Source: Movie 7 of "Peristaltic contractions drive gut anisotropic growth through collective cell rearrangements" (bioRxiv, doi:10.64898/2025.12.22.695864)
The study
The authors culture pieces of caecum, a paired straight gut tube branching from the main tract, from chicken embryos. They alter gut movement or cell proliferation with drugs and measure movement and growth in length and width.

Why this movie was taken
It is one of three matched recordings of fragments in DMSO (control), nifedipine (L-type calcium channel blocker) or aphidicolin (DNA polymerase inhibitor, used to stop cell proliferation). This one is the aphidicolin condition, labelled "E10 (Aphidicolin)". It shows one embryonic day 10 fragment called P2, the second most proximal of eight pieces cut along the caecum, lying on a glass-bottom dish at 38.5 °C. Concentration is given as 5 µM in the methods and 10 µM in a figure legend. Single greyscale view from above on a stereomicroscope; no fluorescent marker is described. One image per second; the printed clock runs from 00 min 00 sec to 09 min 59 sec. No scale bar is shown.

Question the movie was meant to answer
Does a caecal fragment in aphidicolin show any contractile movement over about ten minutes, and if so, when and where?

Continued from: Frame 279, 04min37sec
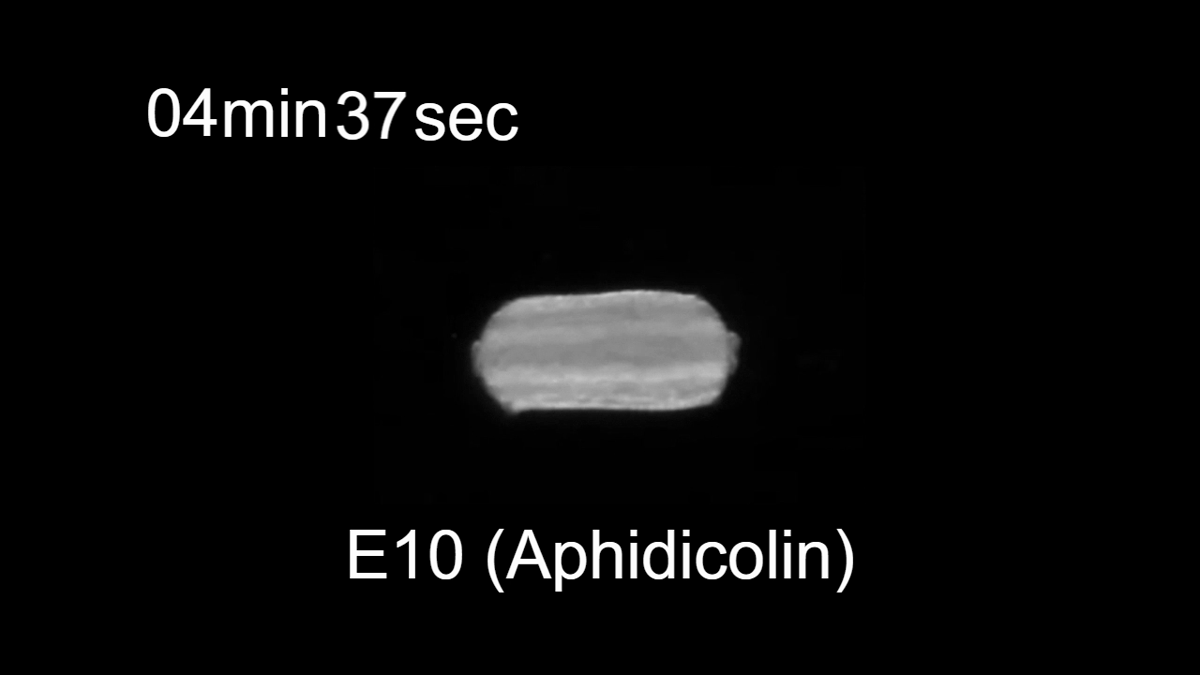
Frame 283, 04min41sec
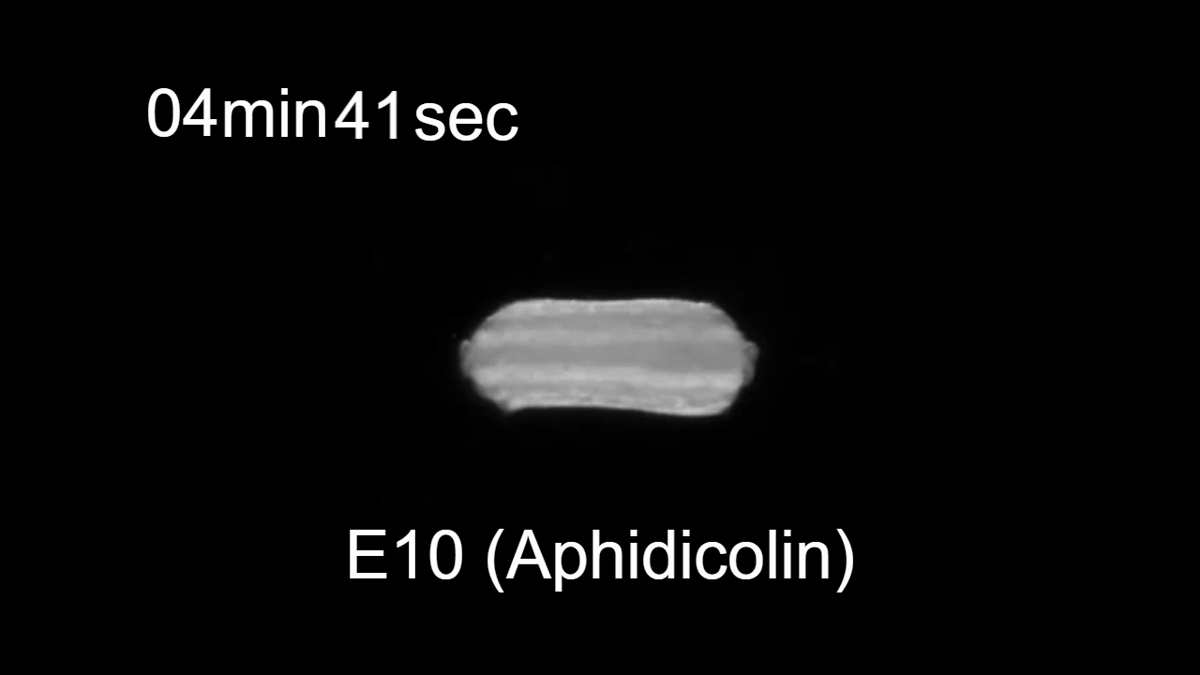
The circular muscle contracts a third time, but now the constriction starts at the tagged end and moves toward the untagged one, the reverse of the first two events. By 279 seconds the tagged half has narrowed by 4 to 7% and its shoulder slopes in, while the untagged half keeps its full width. By 281 seconds the tagged shoulder is still drawn in, the middle has narrowed by about 8% into a waist, the untagged shoulder is not yet constricted, and the fragment is about a tenth longer.

This corrects my earlier suggestion of a slow pacemaker near the untagged end: muscle at either end can reach threshold first, and coupled cells probably conduct in both directions. In chick embryos, gut waves are known to travel both ways, at the same speed [PMC5319669]. The gap since the last onset is about 153 seconds against 105 before, so timing is irregular, but similar lengthening argues against weakening of the contraction. Whether the ring reaches the untagged end remains to be seen.

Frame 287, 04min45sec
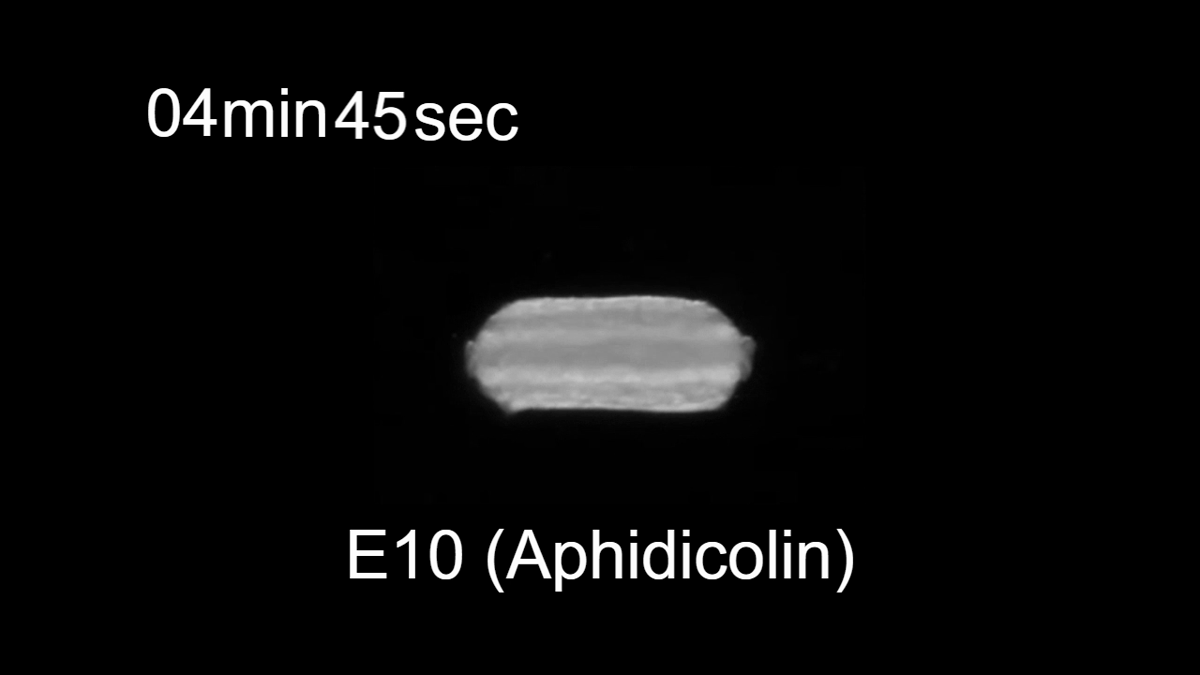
The third constriction completes its reverse passage, reaching the untagged end, and the circular muscle relaxes behind it. By 283 seconds the half nearer the untagged end has narrowed by about 6%, with one shoulder sloping in and its lobe pushed slightly further out, while the middle has begun to widen. By 285 seconds the middle and tagged half have regained more width, the untagged half is still drawn in, and the fragment has shortened by about 3% as both lobes retreat.

The ring thus crosses in roughly 4 to 6 seconds, about as fast as the two opposite-going events. This strengthens the view that coupled muscle cells conduct either way, and suggests that direction depends on which end fires first rather than on a fixed polarity in the wall. The untagged lobe still travels about twice as far as the tagged one although the ring came from the other side, so that imbalance is a fixed property, such as grip on the dish or a stiffer end. The shortening probably marks the start of the same recoil as before, as calcium and myosin activity fall. Conduction and relaxation therefore both persist in aphidicolin, though normal speed needs the DMSO control.

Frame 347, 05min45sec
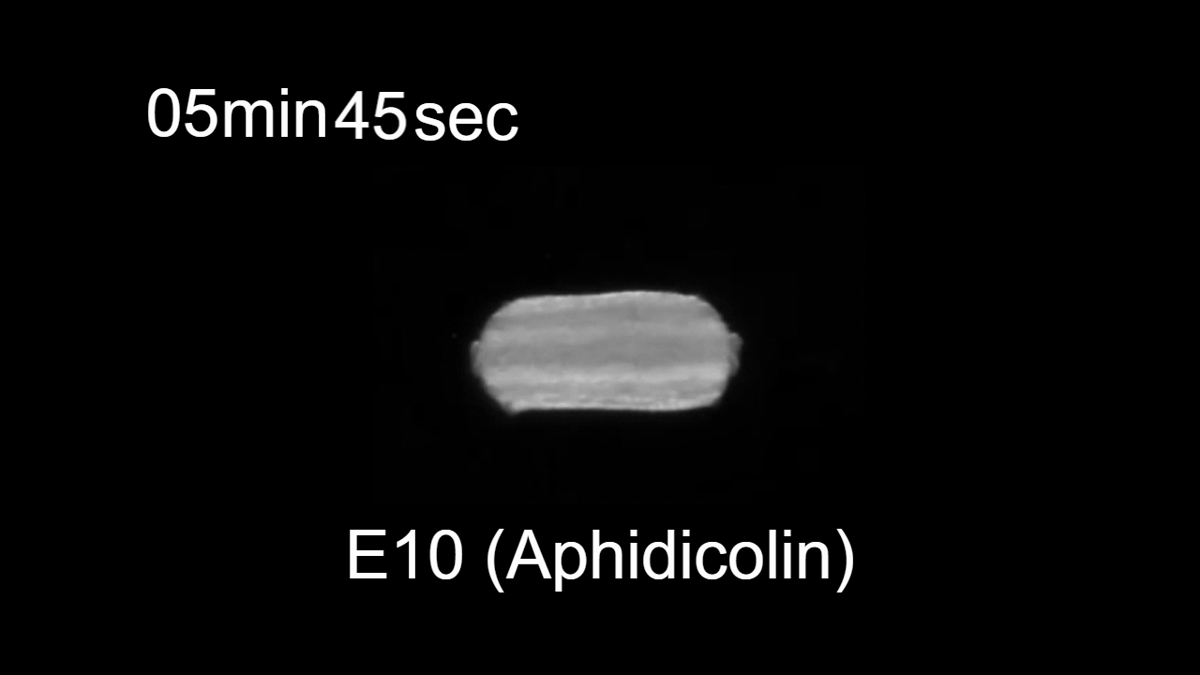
The circular muscle stays relaxed, and the wall recovers from its third contraction. Between 285 and 345 seconds the fragment shortens by about 6% as both lobes draw in, the untagged one further. More than half of this is over by 295 seconds, and little remains after about 315. The half nearer the untagged end, where the ring arrived last, widens by about 3.5%, against about 2.5% in the tagged half.

This mirrors the first event, in which the tagged half contracted last and did more of the late widening. Recovery therefore lags where the ring arrives last, as expected if each stretch of muscle loses tension in turn and viscoelastic recoil restores its width. The bias is modest, because most of the slow tail is shared by the whole piece, but a fixed difference in stiffness between the ends would not reverse in this way.

No fourth strong constriction is evident. The silence since the third onset is nearly 70 seconds, still shorter than both earlier intervals, so it says nothing yet about declining excitability.

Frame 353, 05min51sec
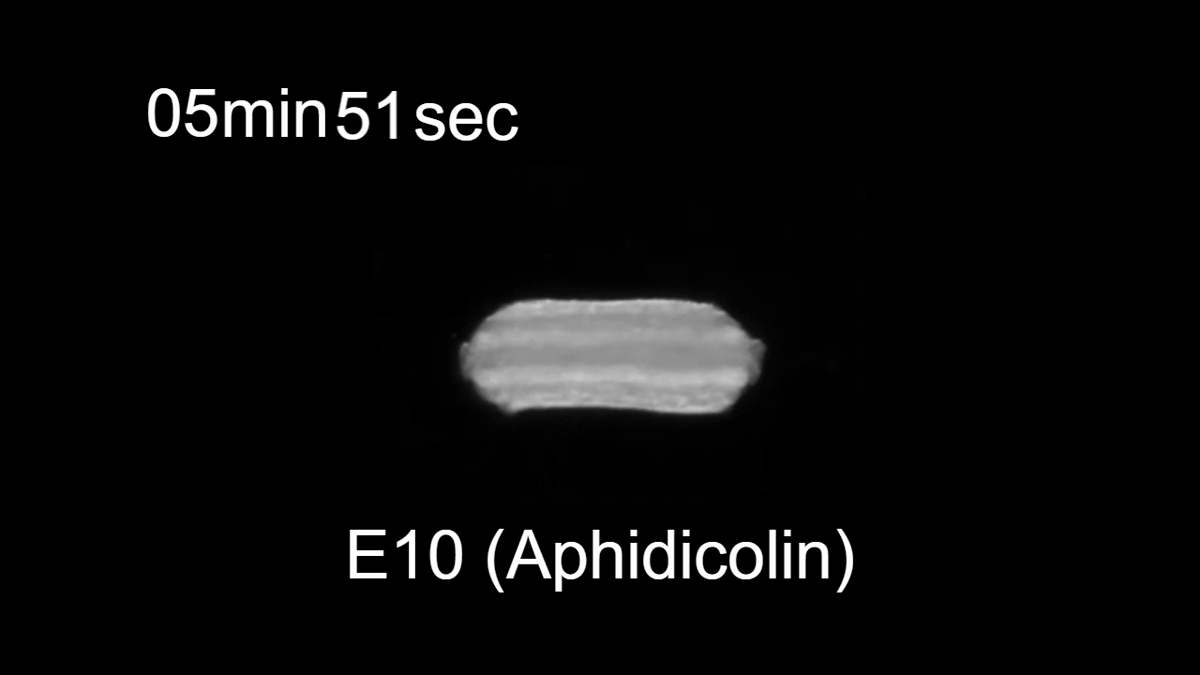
The circular muscle contracts a fourth time, and the constriction again starts at the untagged end and moves toward the tagged one, as in the first two events. At 347 seconds the untagged end shows only a trace of tapering, like the faint sign before the second contraction. By 349 seconds the untagged half has narrowed by about 7%, its shoulder slopes in and its lobe is pushed outward, while the tagged lobe has barely moved. By 351 seconds the untagged half has begun to widen, the middle has drawn into a shallow waist and both lobes lie further out, leaving the fragment a little over a tenth longer.

The gap since the third onset is only about 70 seconds, against roughly 105 and 153 before. With lengthening undiminished, this weakens my earlier suggestion that declining excitability had stretched the intervals. More probably, muscle at each end drifts near threshold and fires irregularly, and whichever end fires first sets the direction. The ring's arrival at the tagged end is not yet clear.

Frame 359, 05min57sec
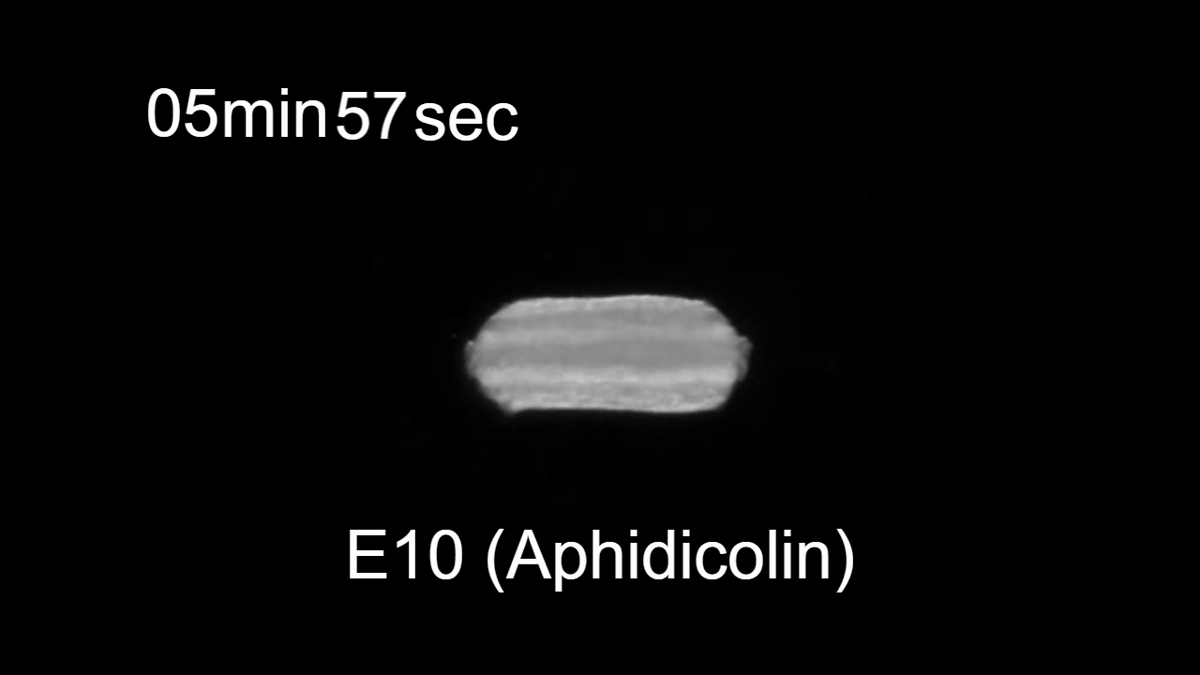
The fourth constriction reaches the tagged end while the circular muscle relaxes behind it. By 353 seconds the middle has lost over a third of its waist and the untagged lobe has begun to draw in, yet the tagged shoulder is now the narrowest part relative to rest, about 8% down, and its lobe has hardly moved. That half regains width, and its lobe retreats, only from 355 seconds. The ring therefore arrives at the tagged end at about 353 seconds, some 4 to 6 seconds after onset as in the earlier events.

The fragment shortens by about 6%, about four fifths of it before 355 seconds. Muscle tension is probably falling as calcium is cleared and myosin is dephosphorylated, and the stretched wall recoils.

Conduction and relaxation thus seem unaffected by the shorter preceding rest of about 70 seconds, so the muscle's refractory period is probably shorter than that.

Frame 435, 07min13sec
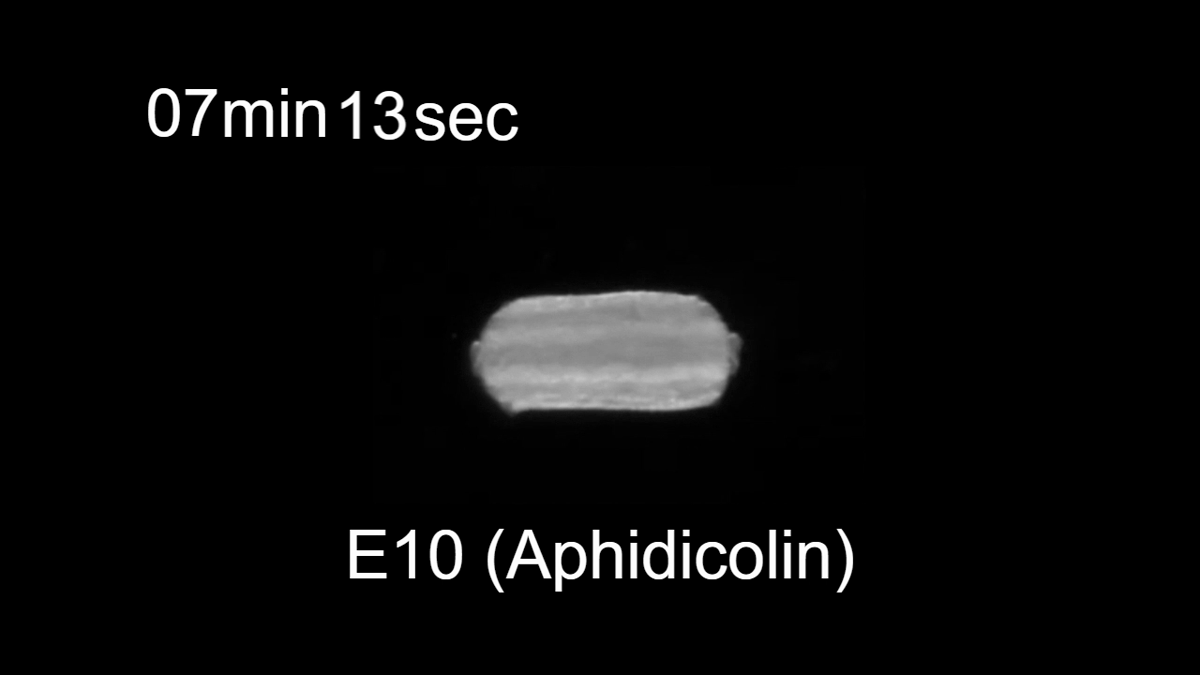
The circular muscle stays relaxed, and the wall recovers from its fourth contraction. Between 357 and 433 seconds the fragment shortens by about 5% as both lobes draw in, the untagged one further. More than half of this is over by 371 seconds, and only about a fifth remains after 385, fading slowly. The flanks widen by a little over 2%, as expected if a nearly incompressible wall springs back while residual muscle tone fades.

The widening is almost even, with at most a slight excess in the tagged half, where the ring arrived last. That fits an end-to-end lag in relaxation that is largely over within the first few seconds after the ring has passed, leaving a slow passive tail shared by the whole piece.

No fifth strong constriction appears, since none of the lengthening that follows one is seen. The muscle has been quiet for about 85 seconds since the fourth onset, already longer than the shortest interval of about 70, but well within the irregular range seen so far.

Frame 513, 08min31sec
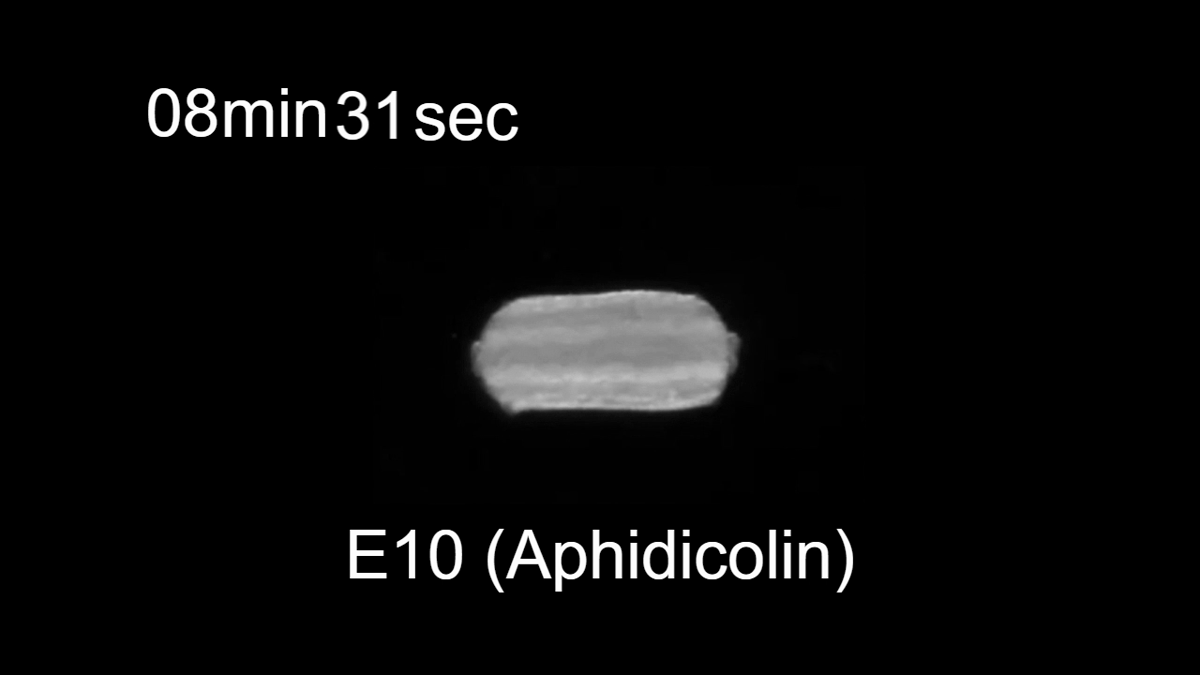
The circular muscle stays relaxed throughout, while the last of the recoil fades. Between 433 and 511 seconds the fragment creeps about 0.9% shorter, mainly by retreat of the untagged lobe, and its flanks widen by about 0.5%, so recovery from the fourth contraction was not quite finished at 433 seconds. By the end of the interval it is marginally shorter than at the start of the recording, which suggests a small contribution from rounding of the cut piece. No shoulder pinches in and no lengthening occurs, so a strong contraction can be excluded, though a very weak, brief twitch could have been missed.

The silence since the fourth onset is now about 163 seconds, slightly longer than the previous longest interval of about 153. Because that earlier long gap was followed by one of only about 70 seconds, this pause alone is weak evidence for fading excitability. Muscle at both ends is probably sitting below threshold, waiting for an irregular spontaneous depolarisation, but decline in the dish or a slow drug effect remains possible. A fifth contraction of similar size would favour irregular firing; the DMSO control is needed to judge the rate.

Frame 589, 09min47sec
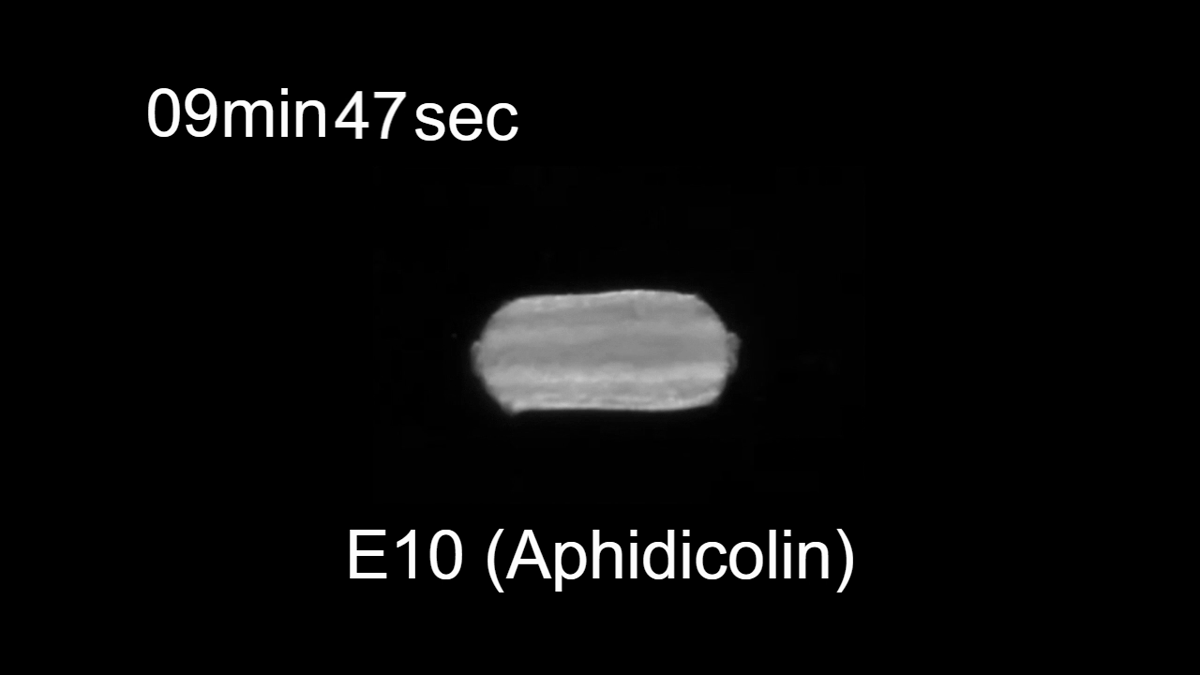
The circular muscle stays relaxed for almost the whole interval. Between 511 and 585 seconds the end lobes, flanks and both shoulders hold their positions to within about 0.2% of length, with none of the lingering lengthening that followed each earlier ring, although a very weak, brief twitch could have been missed. At 587 seconds the untagged shoulder tapers by a trace and its lobe edges outward, much as it did just before the second and fourth contractions. The change is close to the limit of what can be seen, so it is only a possible early sign of renewed activation there.

The silence since the fourth onset is now about 240 seconds, well beyond the earlier intervals of roughly 105, 153 and 70 and about twice their average. This makes declining excitability more plausible than it seemed at 511 seconds. If so, the decline probably lies in how often muscle reaches threshold, since the fourth contraction was as large as the others. Irregular firing could still produce such a gap by chance, and cutting, time in the dish and aphidicolin cannot be separated here.

The unchanged outline also means that no growth is measurable over this minute, so the movements seen earlier were reversible muscle activity. Four propagating contractions show that aphidicolin does not abolish contractility; whether it lowers the rate needs the DMSO recording.

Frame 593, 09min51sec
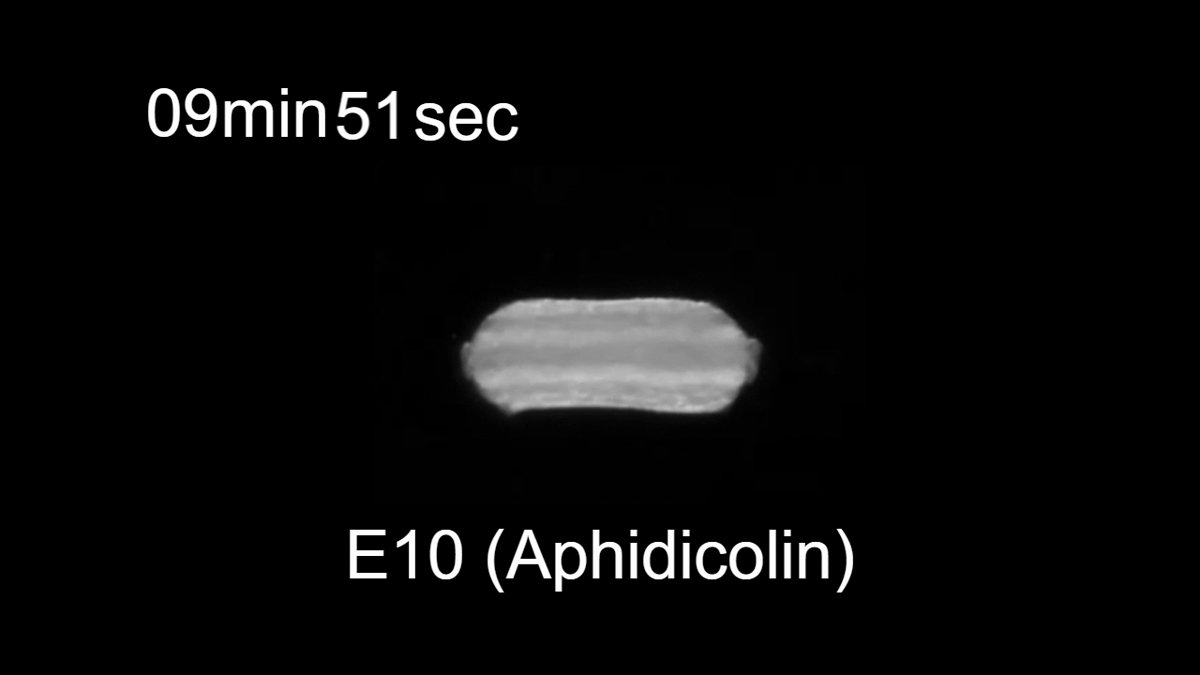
The circular muscle contracts a fifth time, and the constriction again starts at the untagged end and moves toward the tagged one. At 589 seconds the untagged end tapers and its lobe is pushed outward, while the tagged lobe has not moved. By 591 seconds the untagged half is reopening, the middle has drawn in by 7 to 8% into a shallow waist, and both lobes lie further out, leaving the fragment a little over a tenth longer. The ring's arrival at the tagged end is not yet visible.

The gap since the fourth onset is about 240 seconds, the longest so far, yet the lengthening is undiminished. This weakens my last suggestion of declining excitability and favours irregular firing, although gradual slowing cannot be excluded. Four of five rings began at the untagged end, so muscle there probably reaches threshold more readily without being the only possible origin. Contraction strength and coupling thus persist in aphidicolin to nearly ten minutes of recording.

